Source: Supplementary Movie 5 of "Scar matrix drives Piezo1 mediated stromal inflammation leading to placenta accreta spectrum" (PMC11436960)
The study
The authors culture human endometrial stromal fibroblasts, decidualized with hormone treatment, on gels imitating normal endometrium or uterine scar, and test how they affect human trophoblasts.

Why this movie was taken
The text cites it for a migration assay. HTR8 cells (a human extravillous trophoblast line) carrying the nuclear marker H2B-mCherry are kept in fresh medium mixed 1:1 with medium conditioned by fibroblasts from the scar-like gel. The fibroblasts were control, or silenced for CXCL8 (encodes IL-8) or CSF3 (encodes G-CSF), with or without added recombinant protein. No label says which condition is shown. Left panel: unlabelled greyscale transmitted-light view. Right panel: apparently the same field in fluorescence, with red circles around detected objects and coloured lines for tracks, probably from TrackMate; the line colour code is not given. Whole tracks are already drawn in the first frame. The printed clock runs from 0 to 600 min over 61 frames, about 10 min apart (the methods say 20 min). No scale bar.

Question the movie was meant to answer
How do individual cells move in this medium, and how far?

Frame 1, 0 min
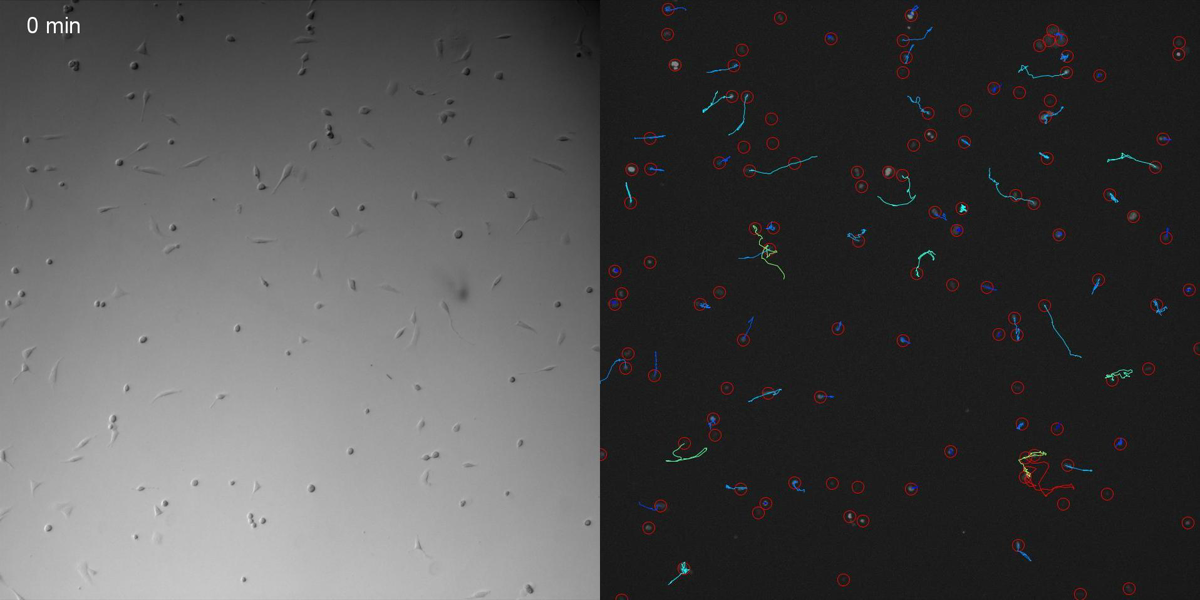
These are HTR8 cells, a line standing in for extravillous trophoblasts, the placental cells that invade the uterine lining and remodel its arteries. In pregnancy decidual stroma helps set how far they go, and in placenta accreta they go too deep, often over a scar. Here the stroma acts only through what it secreted: IL-8 and G-CSF are candidate signals, which in other cells act through CXCR1/2 and the G-CSF receptor to promote actin-driven protrusion and motility. Because the conditioned medium is mixed in, with no imposed gradient, the assay mainly tests how fast and persistently cells move rather than whether they home to a source. The condition is unstated, so this movie alone cannot assign an effect to either factor.

At the start the trophoblasts are sparse and mostly separate, so many can crawl without neighbours blocking them. Some are spread into spindles with tapered ends, as adherent, polarized cells are; many others are compact and round, probably still attaching, though some could be dividing or dying. H2B-mCherry marks chromatin, so each nucleus reports its cell's position, with brightness varying between cells. The pre-drawn tracks summarize the recording, not past movement: a few run long and fairly straight, others double back, and many barely leave their start, suggesting very uneven motility.

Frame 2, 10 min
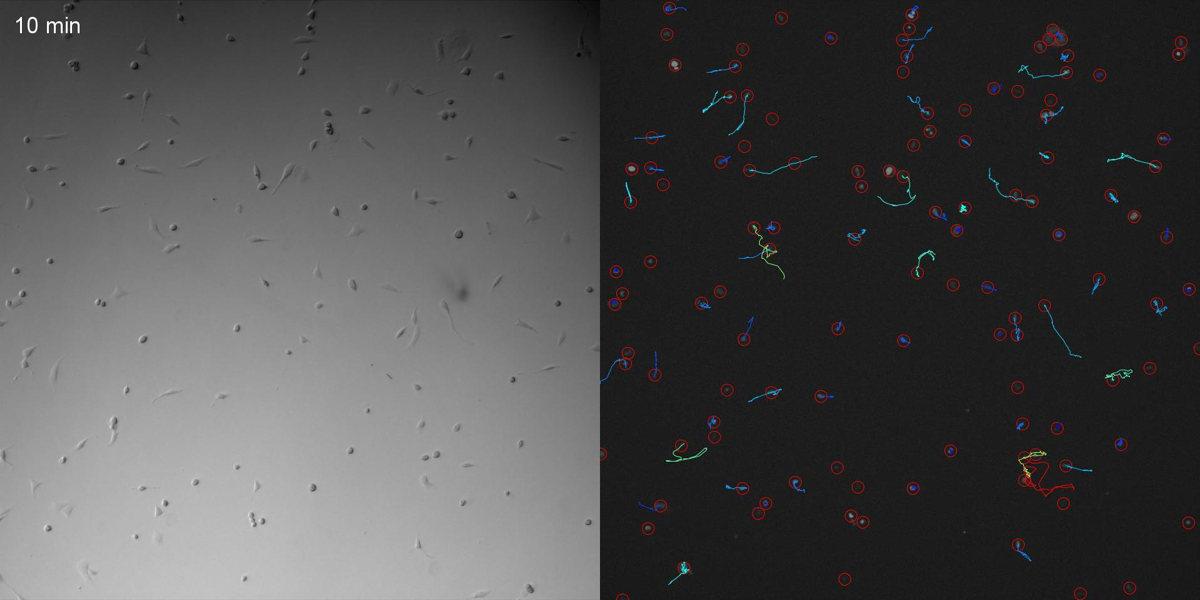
Most trophoblasts have barely moved in these ten minutes: their bodies and H2B-mCherry nuclei stay close to where they were, and the spread spindles keep their orientation. That fits mesenchymal crawling, in which the nucleus advances only after protrusion, new adhesion and rear release, so a single interval mostly catches shape change.

The clearest change is one spindle cell in the lower left, which has collapsed into a small, round body near one former end. It must have released most of its adhesions and contracted its actomyosin cortex; entry into mitosis, retraction or early death could each do this, and one frame cannot separate them.

A small round cell lower in the field jumped about three of its own diameters without spreading or showing a protrusion. It was probably carried passively while loosely attached, so not every displacement of a nucleus here is migration.

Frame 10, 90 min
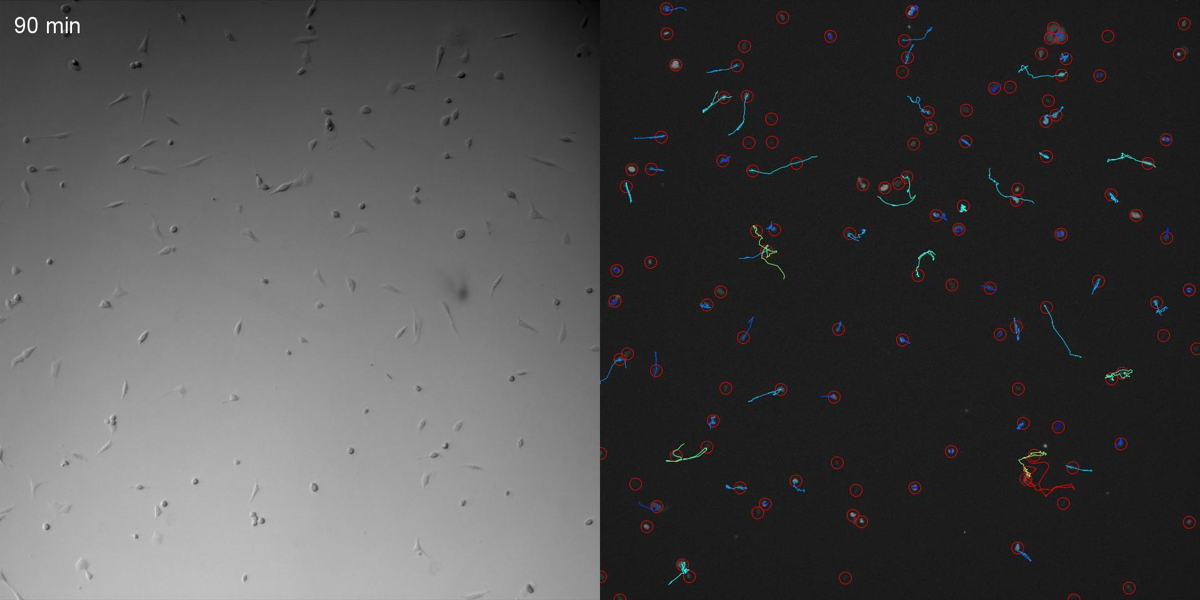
More trophoblasts have now gripped the substrate and polarized. Several compact cells have lengthened into tapered forms, for example one left of centre near the lower-left group, so at least some round cells at the start were still spreading. Spreading probably reflects integrin adhesions maturing and Rac-driven actin pushing the edge outward. The stroma's factors might promote it, but plain attachment in fresh medium could do the same.

Others were round for a different reason: in the upper left, a round cell pinched into two equal bodies between 50 and 60 min, and they stayed side by side. This is most likely cytokinesis, so that cell was probably already in mitosis when recording began.

Movement is uneven: most nuclei stayed within one of their own diameters, while the more mobile ones shifted about two in 80 minutes. A cell right of the upper centre crawled up to and past a neighbour, their nuclei nearly touching, so contact did not stop it. In the upper middle, a brightly H2B-mCherry-labelled spindle swung its axis and moved toward the cells beside it, suggesting a new dominant protrusion. In the lower right, a broad, flat cell moved out and back again, so little of its travel became net progress. Close nuclei are sometimes detected as one, so track identity is less certain at encounters.

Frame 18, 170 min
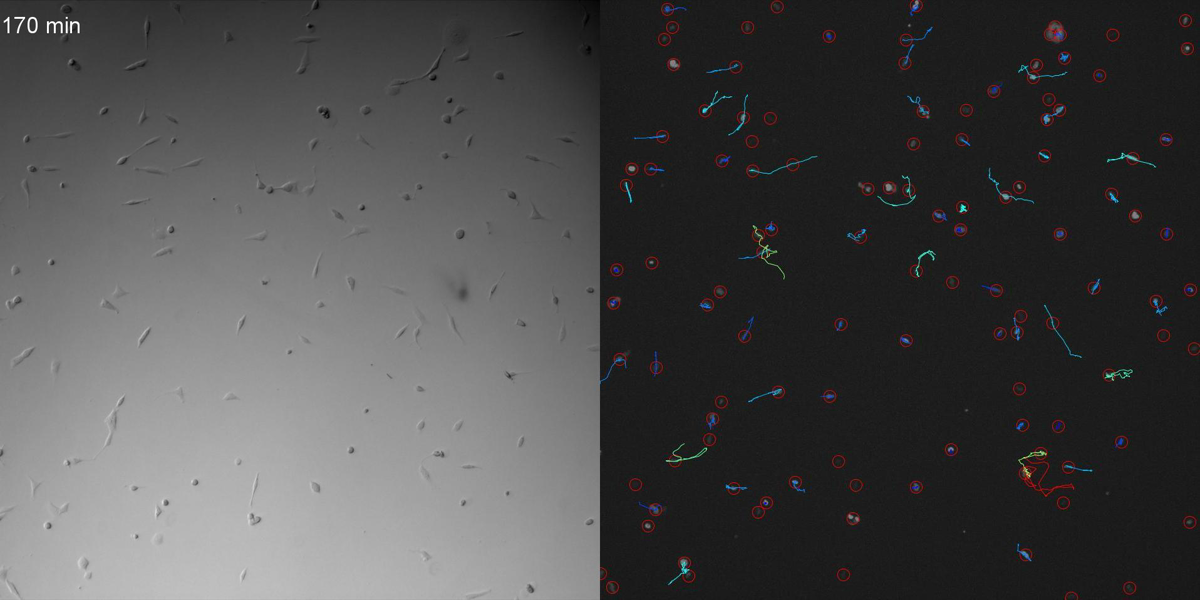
The trophoblasts are still mostly crawling individually, and the more mobile ones now show some persistence. A spindle in the upper left and another right of centre each moved their H2B-mCherry nucleus about two diameters along the cell's long axis, as expected when a stable front pulls and myosin contraction brings the nucleus and rear forward. Many compact cells stayed put, perhaps because they are weakly polarized or adherent.

Meeting a neighbour has mixed outcomes. Right of the upper centre, a nucleus moved away from a compact neighbour as a thin process began to stretch between them, so the two parted without letting go. Just above the centre, a faint nucleus in a flat cell closed on a bright spindle's nucleus until they were detected as one object, which is overlap rather than fusion because both bodies remain. In the upper left, the two bodies from the earlier cleavage spread into one elongated outline.

In the lower left, a flat cell crawled up beside the cell that collapsed at 10 min, which has stayed round and never respread. That favours death over mitosis there. A thin process from a large spindle also reaches this flat cell.

In the upper right, a long, thin form now bridges what were separate bodies, probably touching or overlapping cells. Above centre, two rounded cells came together into a dark, irregular clump. One already carries separate bright H2B-mCherry spots, suggesting fragmented chromatin in a dying cell.

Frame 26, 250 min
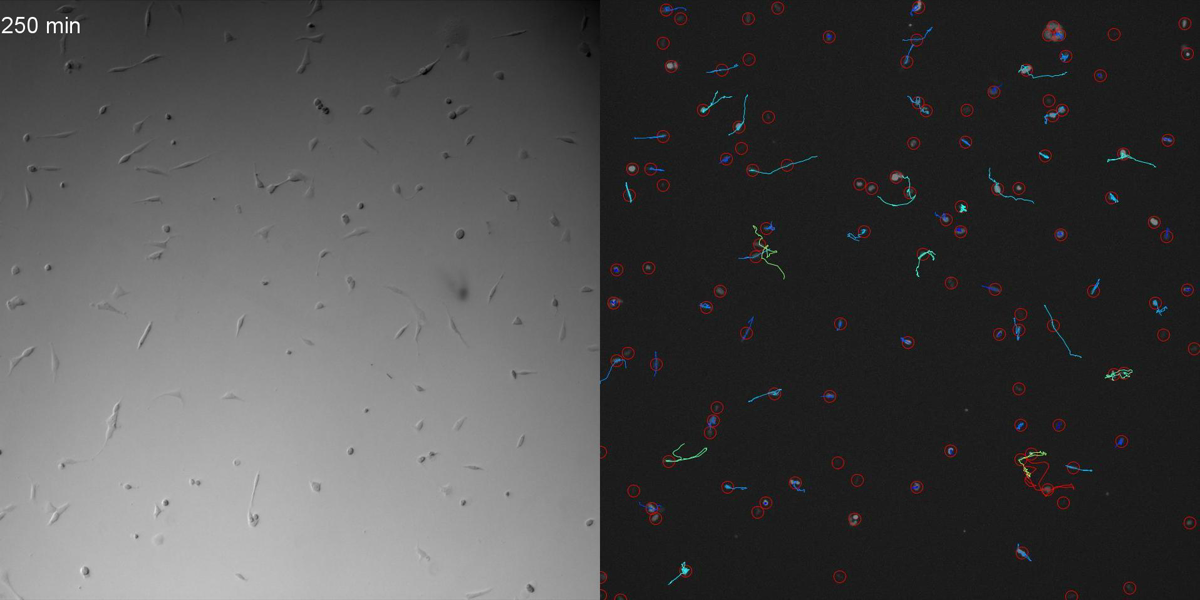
Individual trophoblasts are alternating between stretching, advancing and shortening, so movement comes in bouts. Just above the centre, a thin spindle's H2B-mCherry nucleus barely moved at first, then advanced about one and a half diameters, mostly late in the interval, as the body shortened. That fits adhesions at the rear letting go and myosin contraction pulling in the tail. Near the right edge, a brightly labelled cell did the reverse: it moved early, then slowed and became compact. No track line follows it, so the drawn tracks may not include every mover.

Some cells are dividing. In the lower left, a round cell split between 180 and 190 min into two equal bodies with two H2B-mCherry masses. In the upper left, one detected nucleus became two on separating spindles; these are the cells that cleaved near 60 min, so they are sisters crawling apart.

Also in the lower left, the flat cell reached the collapsed, dark body by about 200 min and is now pressed against it. Right of the upper centre, the migrating cell moved on but stayed tied to its compact neighbour by a long, thin process, probably a tail or retraction fibre. The upper-right bridge has shortened into a thicker spindle. The clump above centre again shows separate bodies, so its cells have not merged. Near the bottom left, a large flat cell rounded up with a smaller cell still attached, possibly for mitosis, though detachment remains possible.

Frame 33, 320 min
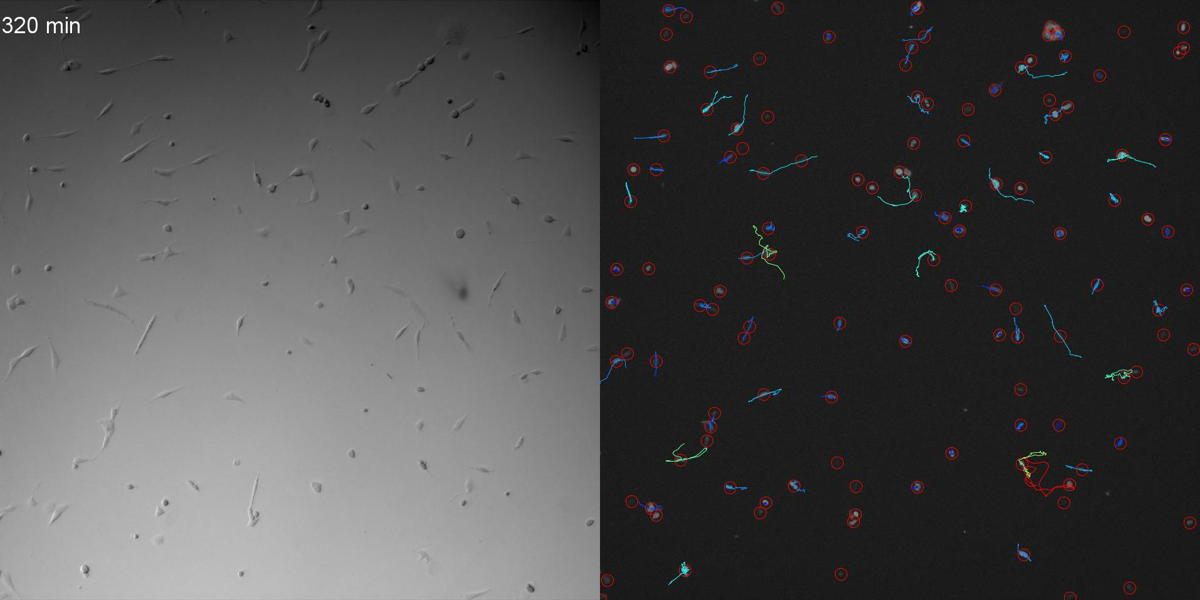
The faster trophoblasts are in another bout of crawling, while cells that led earlier are pausing. In the upper left, a spindle moved its H2B-mCherry nucleus more than one diameter along its long axis, and the broad, flat roaming cell in the lower right travelled nearly three. The migrating cell right of the upper centre hardly advanced and is still tied by its thin process.

In the lower left, the flat cell beside the dark, collapsed body began moving toward the large spindle whose thin process already reached it, and the body moved with it. The dark body is therefore being towed, stuck to the cell or partly engulfed; many non-professional cell lines can take up dead cells (PMC6695441), but uptake is not resolved here.

The spindle left of centre lengthened, and two nuclei are now detected in line within its outline. Two cells lying end to end, possibly sisters, explain this more simply than one stretched nucleus. Just above the centre, a bright signal resolved into two adjacent nuclei. These belong to the bright spindle and the flat cell that had overlapped since the earlier encounter, so they are separating rather than dividing. A thin thread also links that spindle to a compact cell beside it.

The rounded cell near the bottom left is still round and undivided after at least 70 minutes, which weakens the mitosis reading without excluding it.

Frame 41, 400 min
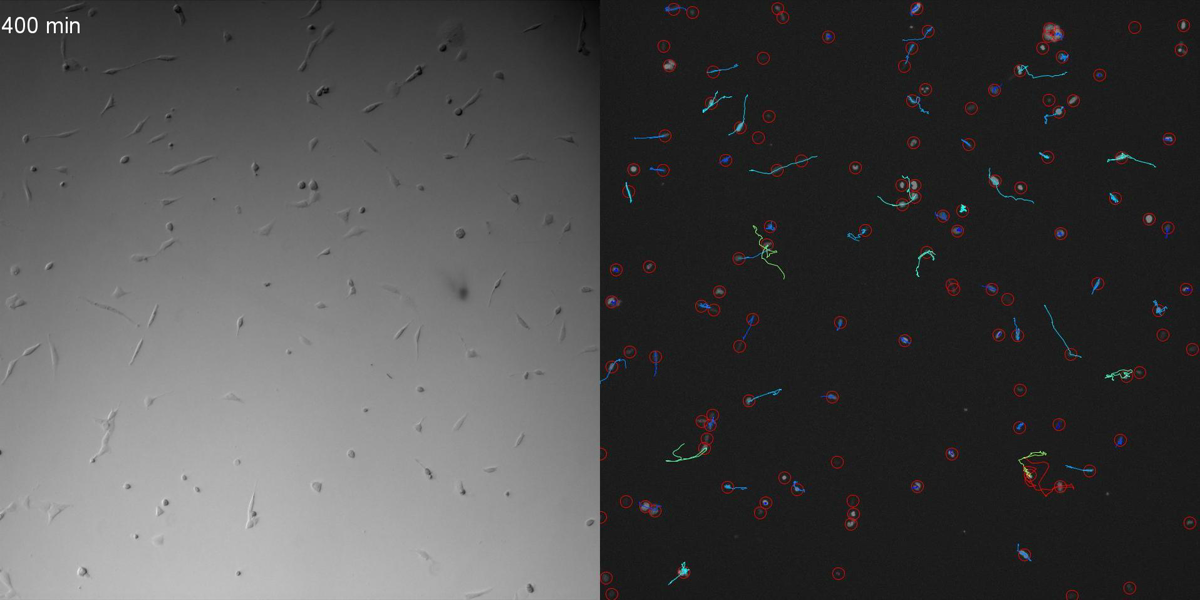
A trophoblast just above the centre rounded up by about 350 min, and its H2B-mCherry signal became small and dense, as in a cell entering mitosis. The thin thread to the bright spindle shortened, and the round cell was drawn about four nuclear diameters toward it by 400 min. Its motion is therefore probably a pull by a neighbour on a weakly attached cell, not crawling. In other cells, mitotic rounding partly detaches the body but leaves thin actin-rich retraction fibres (PMC7614879), which could serve as the tether. The flat cell leading the group kept crawling, while another compact neighbour edged the opposite way, so bulk flow is unlikely.

In the lower left, the flat cell moved its nucleus more than three diameters to meet the large spindle as the link shortened and thickened, still carrying the dark body. In the lower right, the roaming flat cell reached another small dark body that had not moved since the start. From about 360 min that body travels with it too, so carrying of rounded, probably dead cells has now occurred twice.

Left of centre, the tandem nuclei separated to about three diameters as their bodies drew apart, so these are two cells. In the dark clump, one rounded cell spread into a polygon from about 360 min and crawled off. Its partner stayed dark with spotted chromatin, so only part of the clump looks dying.

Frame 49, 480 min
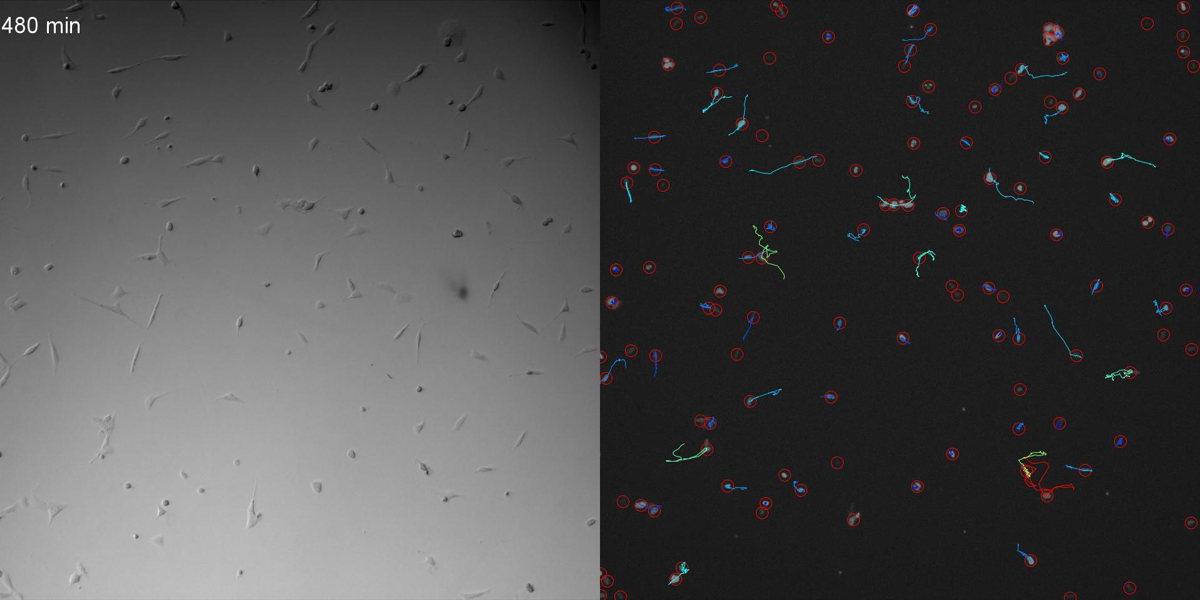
Three trophoblasts divided in this interval. Near the right edge, a cell rounded up by 430 min, showed one compact, elongated H2B-mCherry mass at 450 and two masses at 460, when the body was already pinched into two. Just above the centre, the round cell drawn to the group showed two parallel chromatin bars by about 420 min and two bodies by 430. Near the top right, a round cell beside a broad, flat cell with several nuclei carried a bar-like chromatin plate at 420 min and had split by 440. Parallel masses plus a constricted body fit anaphase and cytokinesis far better than separating neighbours.

The two round bodies that settled onto the group above the centre are therefore daughters of one division. They were pressed against the spindle and the flat leader by 440 min, then began to flatten while the group edged onward as a short chain. Adhesion or following the leader's path could align them; neither is proven.

Left of centre, the tandem spindles stayed separate. Near the bottom left, the rounded cell flattened into a polygon between about 420 and 470 min, so its rounding of nearly three hours was reversible. No pair of daughters was resolved, so either a retraction that recovered or a mitosis that failed fits. The dark clump's spotted nucleus stayed fragmented, still favouring death there.

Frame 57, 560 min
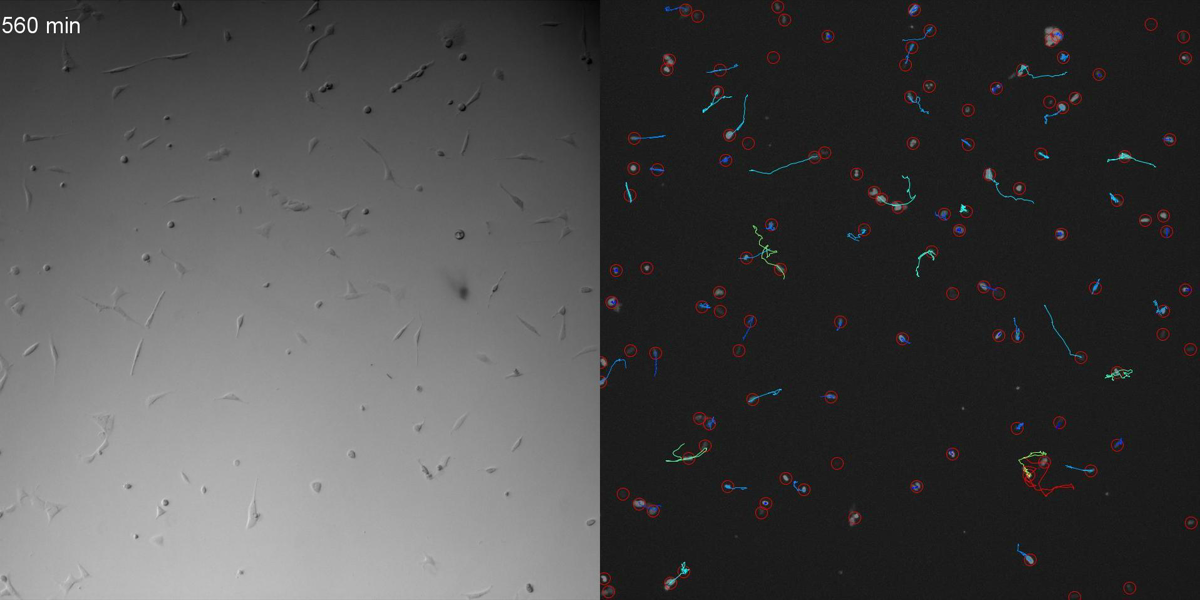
The trophoblasts are still repolarizing and breaking contacts, so path length and net displacement increasingly differ. In the upper right, a cell that had crawled away from the right edge backtracked along its own path by about two nuclear diameters, as if its front and rear had swapped. In the lower left, the cell that had reached the large spindle also turned back by about two. Left of centre, another slowly parted from its neighbour, then sped up after about 530 min as it stretched into a spindle, while the neighbour became compact. Lost adhesion or contact repulsion could free it.

Above the centre, three detected H2B-mCherry signals stayed in line while the front curved, so the chain steers without dispersing. The group contains more cells than that, since two daughters joined it and their nuclei overlap.

Near the right edge, the daughter cells respread from about 490 min and their nuclei moved more than two diameters apart, so motility resumes soon after division. In the upper right, a flat cell rounded up by 520 min and pinched into two bodies at 560, another division.

Right of centre, a cell that had been round since the start blebbed from about 460 to 500 min, then developed an enlarging clear vacuole while its H2B-mCherry was pushed into a crescent. That looks like death rather than entry into mitosis.

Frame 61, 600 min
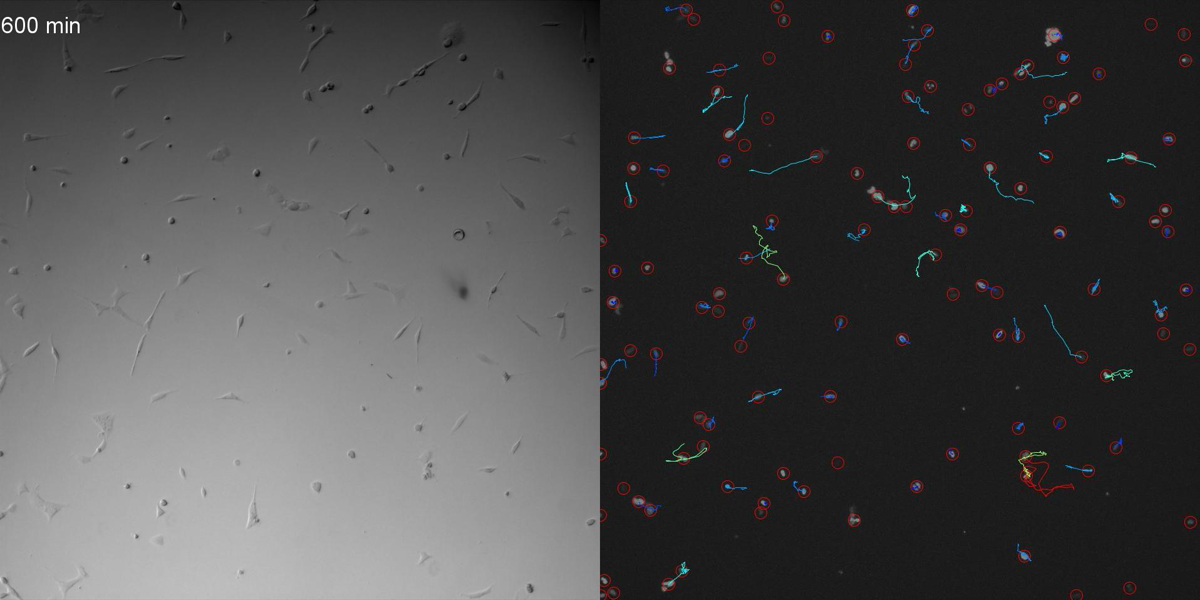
At the end of the recording the trophoblasts are still motile, but several keep retracing ground, so path length exceeds distance gained. In the lower right, a cell with a zigzag track returned about one nuclear diameter along its own path, and the upper-right backtracker continued its reversal. Repeated front-rear switching, without a stable leading edge, would explain this. The broad, flat roaming cell, with its dark body, arrived at another dark clump close to where it started, so hours of travel brought little net progress.

The chain above the centre advanced slightly and kept its curve. A faint H2B-mCherry nucleus became distinct at its rear, most likely one of the overlapping cells moving clear, since two daughters joined this group after the division there. The leader's nucleus stays visible but loses its detection circle, so missing detection does not mean a lost cell.

In the upper right, the two bodies from the 560 min division spread and moved apart, and their nuclei are now detected separately. Right of the upper centre, the long-distance migrator's nucleus became compact and round as its body shortened, suggesting a pause, retraction or early mitosis. Right of centre, the vacuolated cell kept swelling with its chromatin in a crescent, which supports death. Without a condition label, none of this can be assigned to IL-8 or G-CSF.

